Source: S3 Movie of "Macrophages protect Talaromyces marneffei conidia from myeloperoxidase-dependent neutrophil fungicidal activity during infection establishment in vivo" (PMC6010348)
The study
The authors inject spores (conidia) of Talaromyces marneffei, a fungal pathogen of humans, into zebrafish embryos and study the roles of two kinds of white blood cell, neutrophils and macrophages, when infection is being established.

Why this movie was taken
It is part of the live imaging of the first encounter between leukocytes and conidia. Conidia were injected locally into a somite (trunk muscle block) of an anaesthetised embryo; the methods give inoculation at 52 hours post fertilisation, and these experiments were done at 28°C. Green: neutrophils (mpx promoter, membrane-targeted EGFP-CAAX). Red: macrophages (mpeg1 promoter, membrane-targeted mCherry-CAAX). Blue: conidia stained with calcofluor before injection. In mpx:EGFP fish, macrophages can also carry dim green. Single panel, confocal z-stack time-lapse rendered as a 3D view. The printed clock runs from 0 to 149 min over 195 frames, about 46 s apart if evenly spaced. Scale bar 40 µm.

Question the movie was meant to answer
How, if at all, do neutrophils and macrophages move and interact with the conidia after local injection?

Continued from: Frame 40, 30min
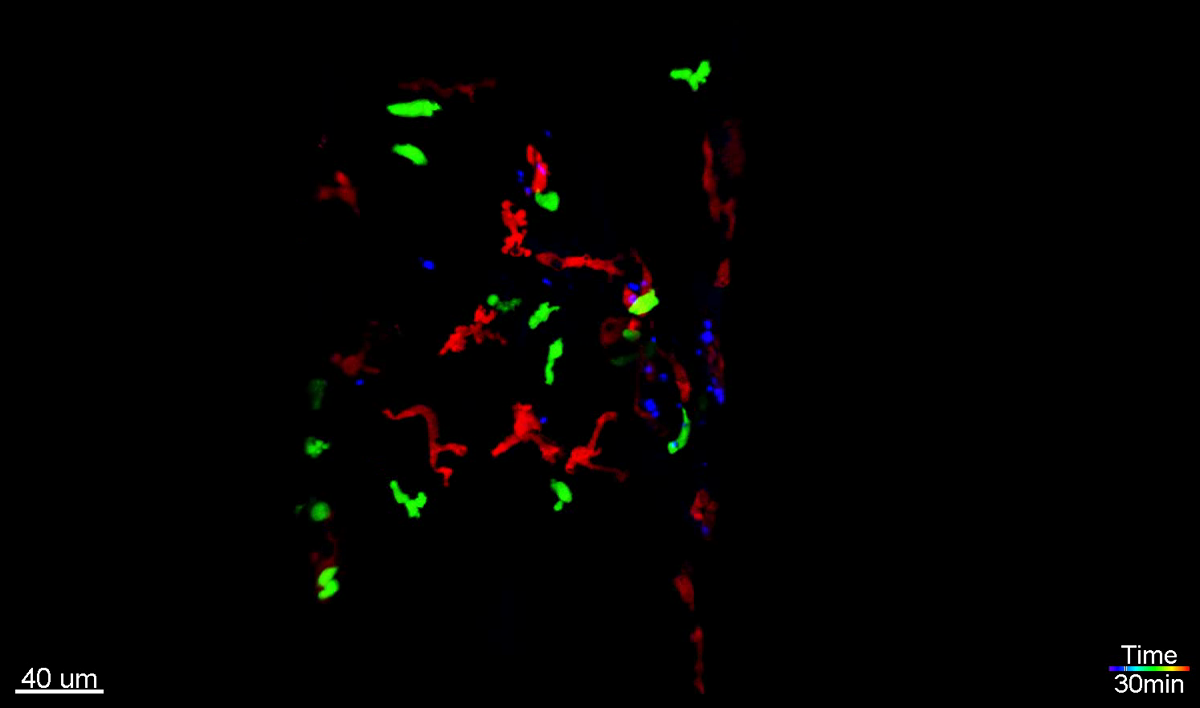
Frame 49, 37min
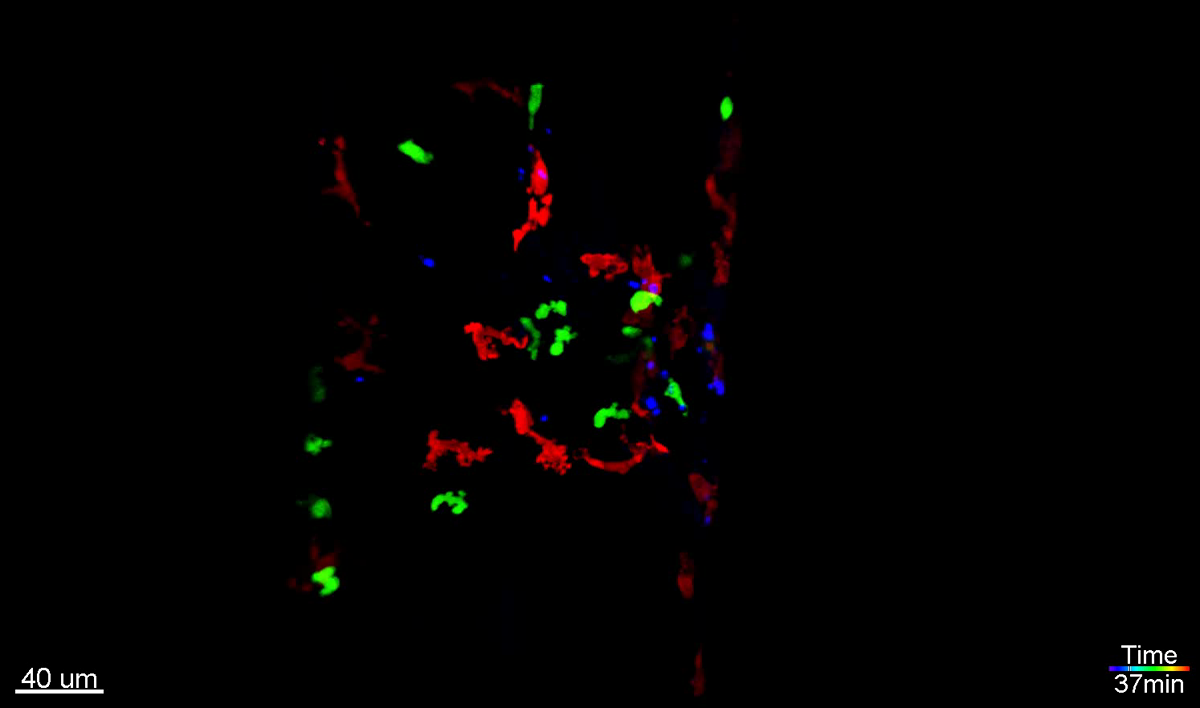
Macrophages are now holding conidia against passing neutrophils. At the upper cluster, the macrophage draws the exposed spore back within its outline at about 31 min and carries two others about 10 µm upward, leaving one at its upper end by 34 min. A neutrophil then squeezes along it and exits beyond, travelling roughly 45 µm. It crosses several spores on the way but visibly takes none, and the others move back down inside the macrophage, strengthening the case for uptake. A second macrophage closes up from below.

At the larger spore group, the captured conidium crosses the neutrophil's outline again at 33–35 min and returns to mCherry alone by 36 min, so it probably stays with the macrophage.

The lobed neutrophil on the conidia-rich side meets a macrophage, shortens and crawls back toward the clump. Its calcofluor spot follows near the rear for about 18 µm, which strengthens the case for a phagosome, although a surface-bound spore remains possible.

The mCherry extension separates as its own cell, shortening toward the larger group. Another neutrophil crosses a macrophage and crawls about 40 µm toward the conidia, whereas the lone central spore is still ignored.

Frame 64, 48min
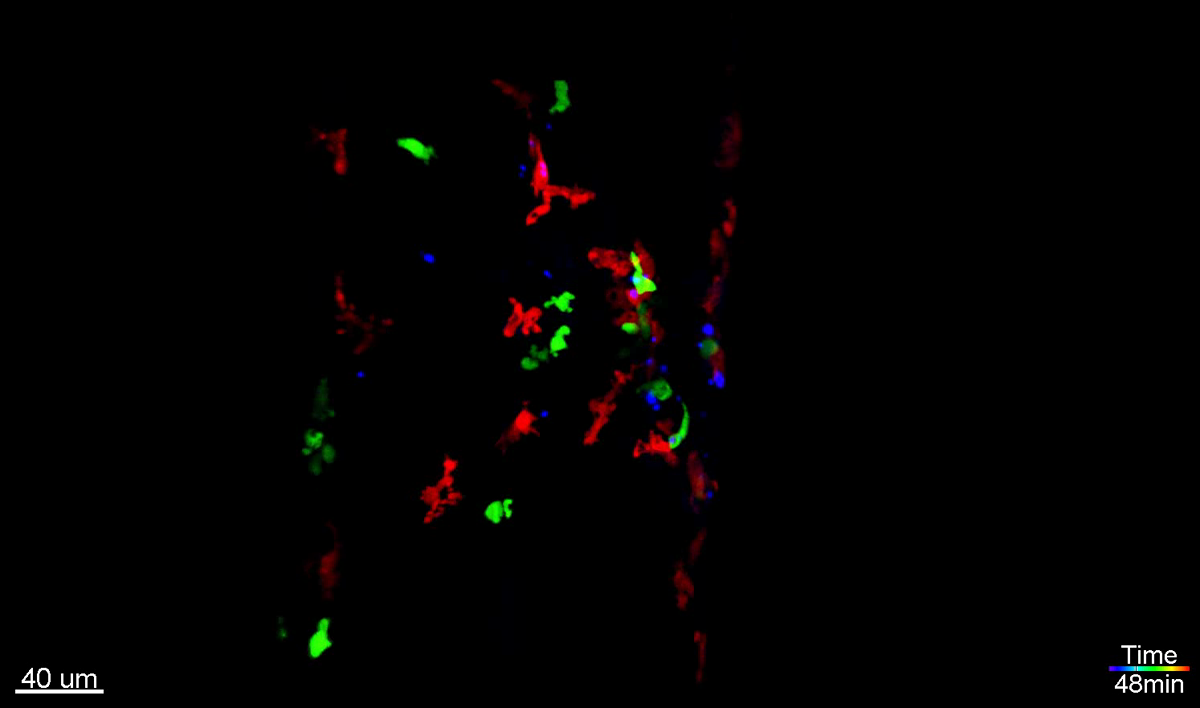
Phagocytes are taking turns at the same exposed conidia, while one neutrophil and two macrophages keep cargo. The lobed neutrophil on the conidia-rich side stretches and crawls past the clump a second time, and calcofluor travels about 15 µm within its outline, ending in its leading end against a macrophage. Cargo that keeps pace through these reversals favours a phagosome, though a surface-bound spore remains possible, and no handover is visible.

At the larger group, the conidium held in mCherry moves about 20 µm up by 42 min and 20 µm back by 48 min, past spores that stay still, which strongly favours transport by a macrophage. The neutrophil there shifts back onto upper spores.

A second neutrophil covers about 25 µm and rounds up against the clump by 46 min. A macrophage parts from its neighbour and creeps roughly 25–30 µm in behind it, so both types are still drawn there. The neighbour stays beside the lone central spore without clearly taking it up.

At the upper cluster, calcofluor stays within the macrophage while its lower companion branches. Another neutrophil runs out of view along the outer margin, so attraction remains incomplete.

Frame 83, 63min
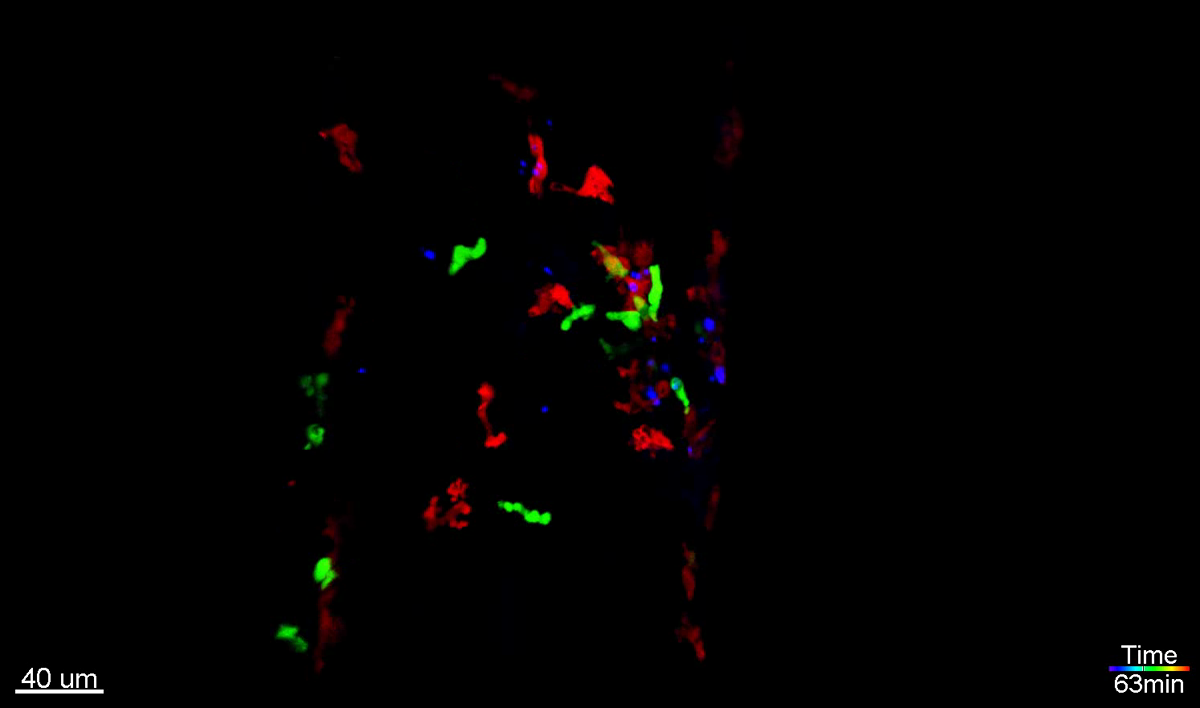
Both phagocytes keep transporting conidia, while more neutrophils gather at the larger spore group. The lobed neutrophil stays beside a macrophage until about 61 min, then withdraws some 25 µm by 63 min with calcofluor still inside its outline. Long contact without visible handover favours retained phagosomal cargo.

At the larger group, the conidium held in mCherry continues its excursions: it drifts outward, swings about 25 µm up by 59 min and returns by 63 min, while the other spores stay still. Staying with mCherry through these reversals favours a phagosome carried by a macrophage. A neutrophil there slides off its conidia by 53 min and leaves them in place, so that overlap was reversible.

One neutrophil slips along the upper cluster's macrophage, leaves its calcofluor behind and travels about 80 µm to the larger group, where central neutrophils also converge. Shared attractants, possibly including leukocyte signals, could explain this. At the clump, the second neutrophil leaves early and a macrophage spreads over the area. The lone central spore remains exposed as its neighbouring macrophage moves away.

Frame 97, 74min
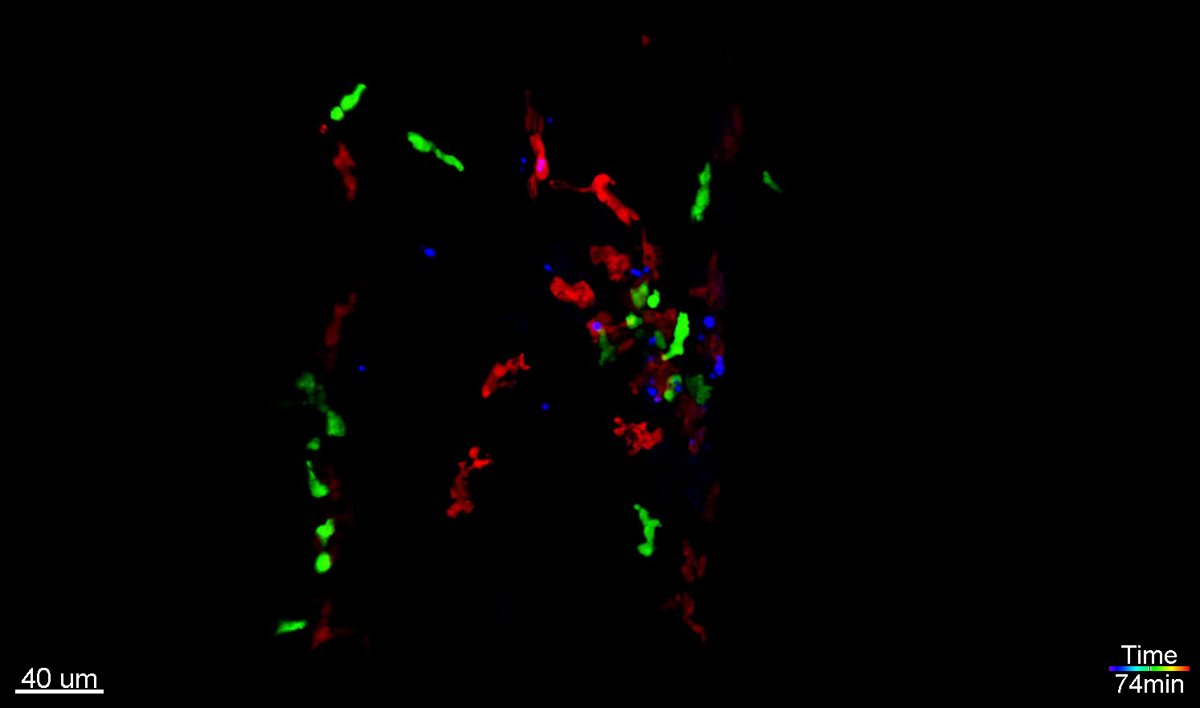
Neutrophils are gathering briefly at the larger spore group, while a macrophage there seems to keep hold of a conidium. Several neutrophils press into a knot over its spores by about 67–68 min, then loosen, one moving toward the neighbouring clump. In other tissue damage, neutrophils swarm through relayed signals such as LTB4 (PMC7372224), and zebrafish tail wounds can show clusters that form and disperse within an hour (PMC8298094); this could be a small version, but spore cues alone might suffice. The macrophage's calcofluor spot passes beneath or through the knot and ends about 25 µm away, still within mCherry. This favours phagosomal transport, though crowding interrupts the track.

Between the group and the clump, a conidium shifts about 12 µm over 64–70 min after a neutrophil slides onto it, then stays where it is left, so contact can also displace spores. The lobed neutrophil retains its cargo by the clump as a dimmer neutrophil spreads alongside.

Supply continues: one neutrophil enters near the outer margin and covers almost 60 µm in about 4 min, another crosses roughly 55 µm toward the conidia-rich side, and more line the far margin. Yet one neutrophil passes within about 10 µm of an isolated spore and crawls away.

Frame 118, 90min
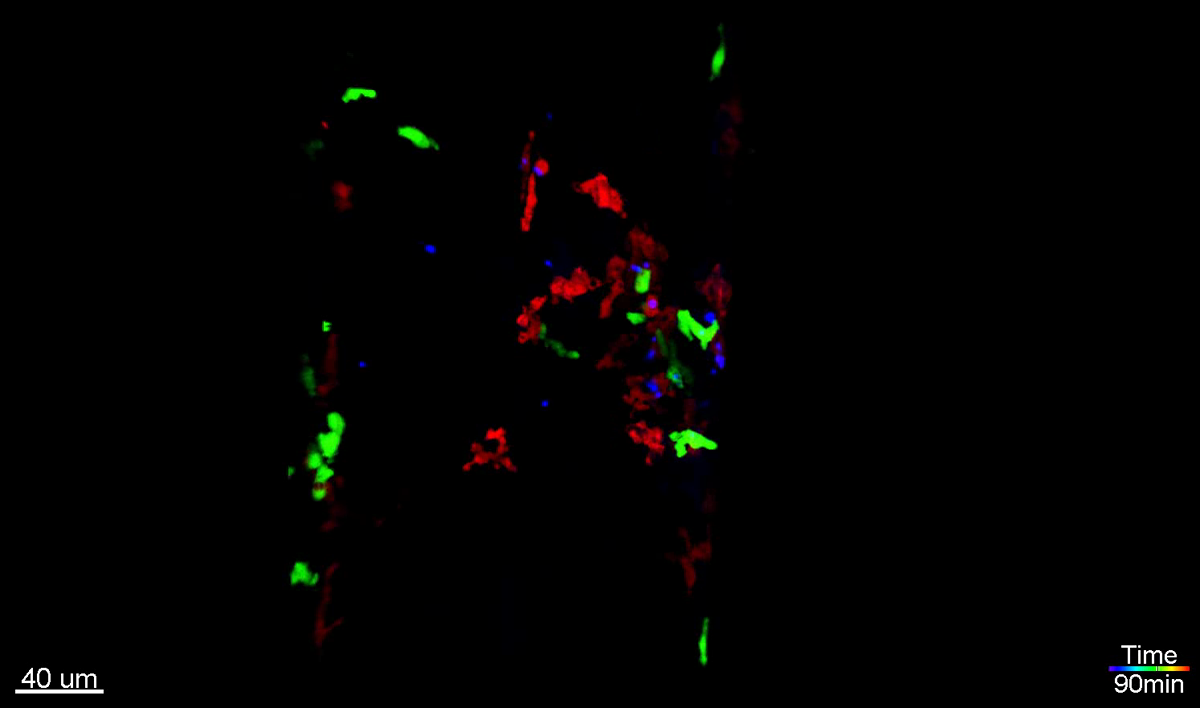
Macrophages are consolidating around the spores while neutrophils turn over. A new macrophage enters from beyond the upper cluster, stretches and crawls roughly 70 µm in 10 min to merge in outline with the macrophages above the larger group. A central macrophage also creeps about 25 µm closer, probably following fungal, damage or leukocyte cues. At the larger group, the macrophage's calcofluor spot returns about 25 µm toward the other spores, within mCherry throughout, strengthening the case for phagosomal transport. The lobed neutrophil still holds its cargo.

At the upper cluster, mCherry separates into a thin strand and a rounded body that keeps the calcofluor. Overlapping cells parting or one macrophage reshaping could explain this; cell death would be a guess.

The neutrophil knot stays loose: two nearby neutrophils crawl 50–60 µm away in opposite directions, while another arrives along the outer margin. Others bunch at the far margin, so a sustained swarm is not evident.

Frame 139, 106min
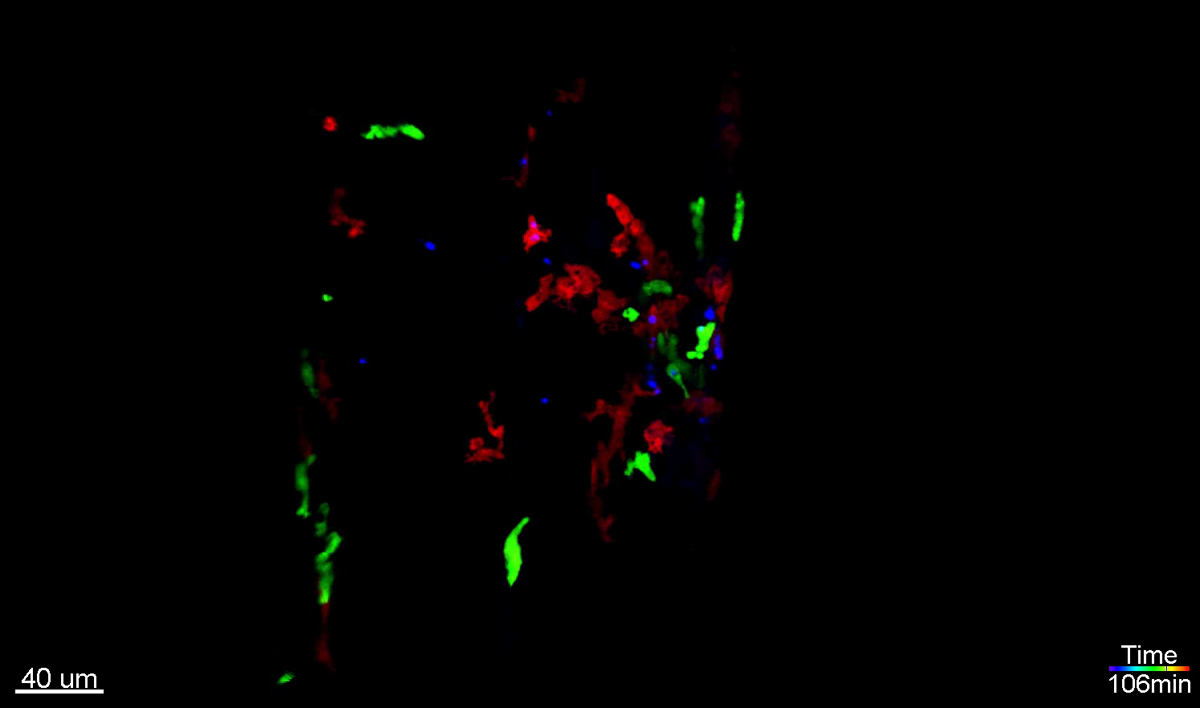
The infection site is now a place of exchange: neutrophils pass through while macrophages hold or move spores. The upper-cluster macrophage gives especially clear evidence of uptake. Its strand and rounded body rejoin by about 95 min, then the cell compacts and moves roughly 30 µm toward the larger group with calcofluor inside its outline. This favours phagosomal cargo and argues against the cell death I floated earlier, though one spore stays behind with a strand of dim mCherry.

A neutrophil leaves the conidia-rich side, skirts the lone central spore near 98 min, touches the branched macrophage and crawls on, about 95 µm overall, leaving the spore. Another comes about 80–90 µm in the opposite sense, toward the clump, and a third approaches the clump from above while a fourth leaves it. Opposing traffic fits neutrophils losing sensitivity to local cues, or competing cues; net neutrophil drift toward the spores is no longer detectable, so it does not look like a growing swarm.

Below the clump, mCherry now forms a long branched outline, probably two macrophages meeting.

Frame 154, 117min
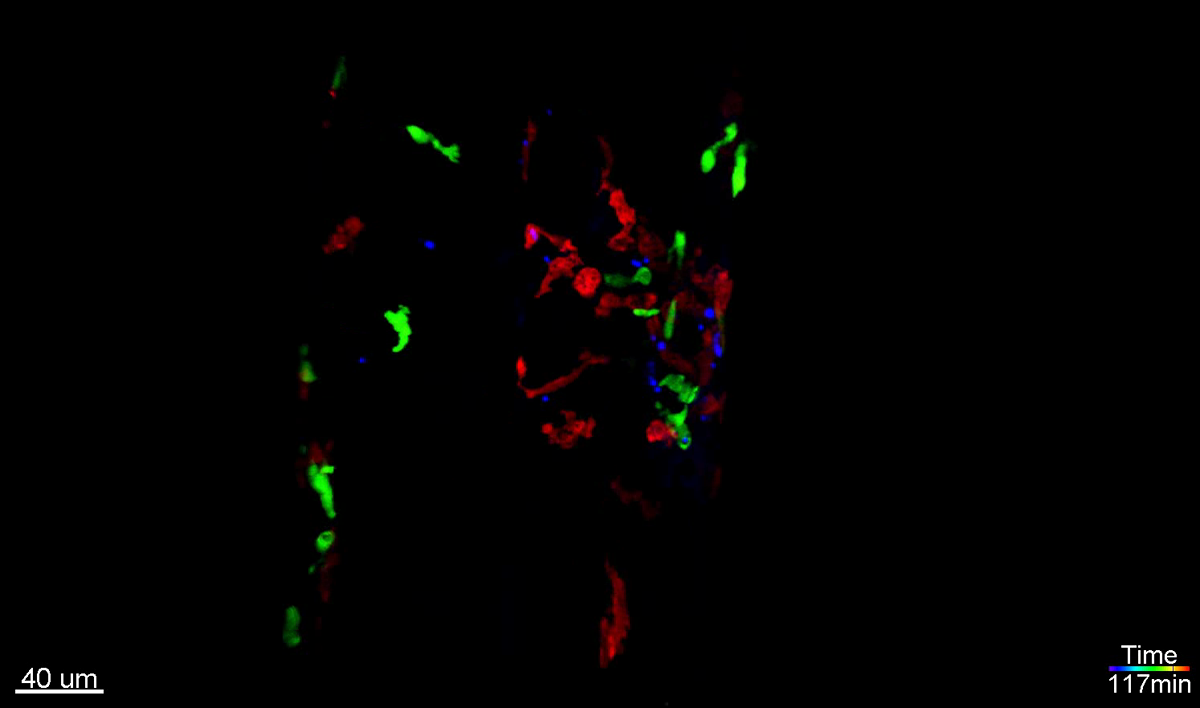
The infection site keeps exchanging cells, and a neutrophil again transports a conidium. Beside the clump, a neutrophil, probably the lobed one because its calcofluor can be followed with only short gaps, moves about 30 µm, mostly by 110 min, with the spot inside its outline, then stays against a macrophage. This fits phagosomal cargo; no handover is visible. At the larger group, the conidium long held in mCherry shifts about 14 µm toward the clump by 113 min, where mCherry is faint and its carrier unclear.

The branched macrophage finally reaches the lone central spore and overlaps it at about 113–115 min, but by 117 min its stretched body has slid off and the spore has not moved. A neutrophil entering from the far margin likewise touches another isolated spore and crawls on. Contact still does not ensure uptake.

The long mCherry outline was indeed two macrophages: they part, and one crawls nearly 60 µm away from the spores, so macrophages turn over too. Another neutrophil probably leaves the clump and travels about 80–90 µm along the outer margin. The upper-cluster macrophage keeps its calcofluor while extending toward a neighbour, which rounds up.

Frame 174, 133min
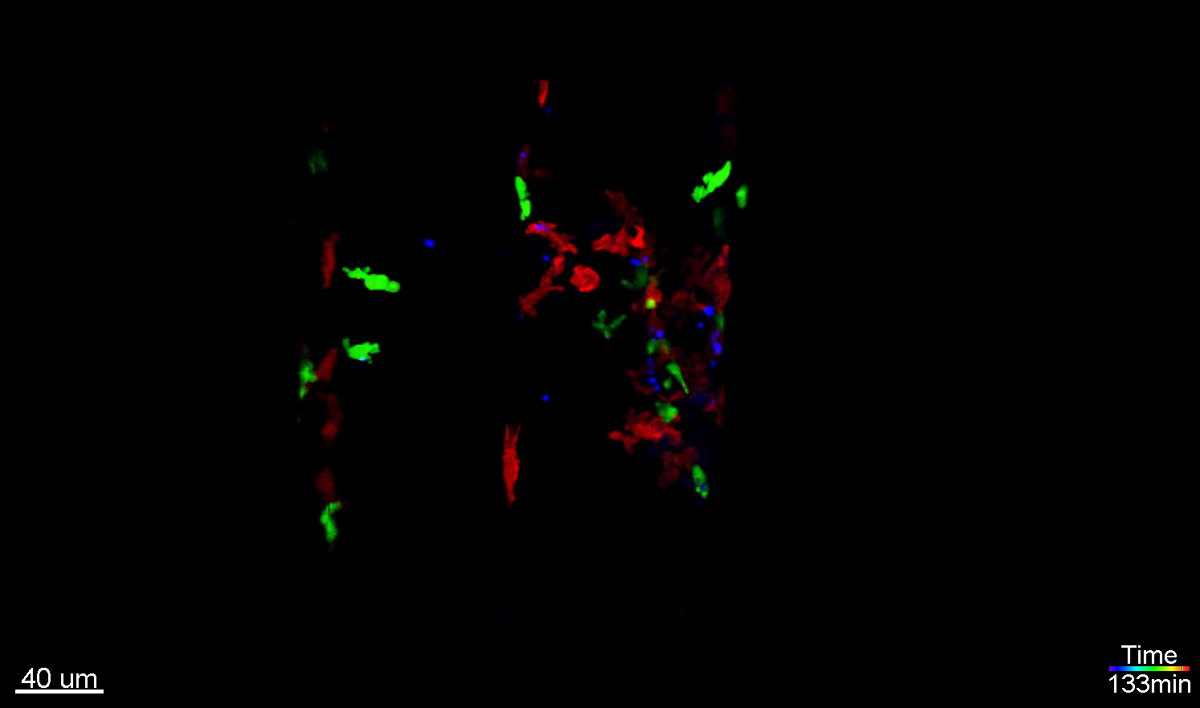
Macrophages are consolidating around the spores, and one may be clearing neutrophil material as well as fungus. A flattened mpx body, perhaps the small one that had sat almost still there for much of the movie, compacts by 123 min to about 5 µm wide and shifts some 7 µm. A macrophage gathers over it by 127 min and still overlaps it at 133 min. Efferocytosis of a dying neutrophil or fragment is possible, but neither death nor internalisation is shown.

The branched macrophage draws off the lone central spore by 123 min and crawls into the clump, leaving the spore exposed. Another macrophage from below joins it, and a third enters the imaged volume, travelling about 80 µm in 8 min, so supply continues.

The cargo-bearing neutrophil parts from its macrophage and moves roughly 20 µm outward with calcofluor, so it has not visibly handed over its conidium. Another neutrophil rounds over the upper spores, then leaves them. The upper-cluster macrophage keeps its calcofluor as a neutrophil reaches it. The spore it left behind moves about 10 µm up and 15 µm back within a dim macrophage, which favours uptake there too. Another neutrophil overlaps an isolated spore, so far only contact.

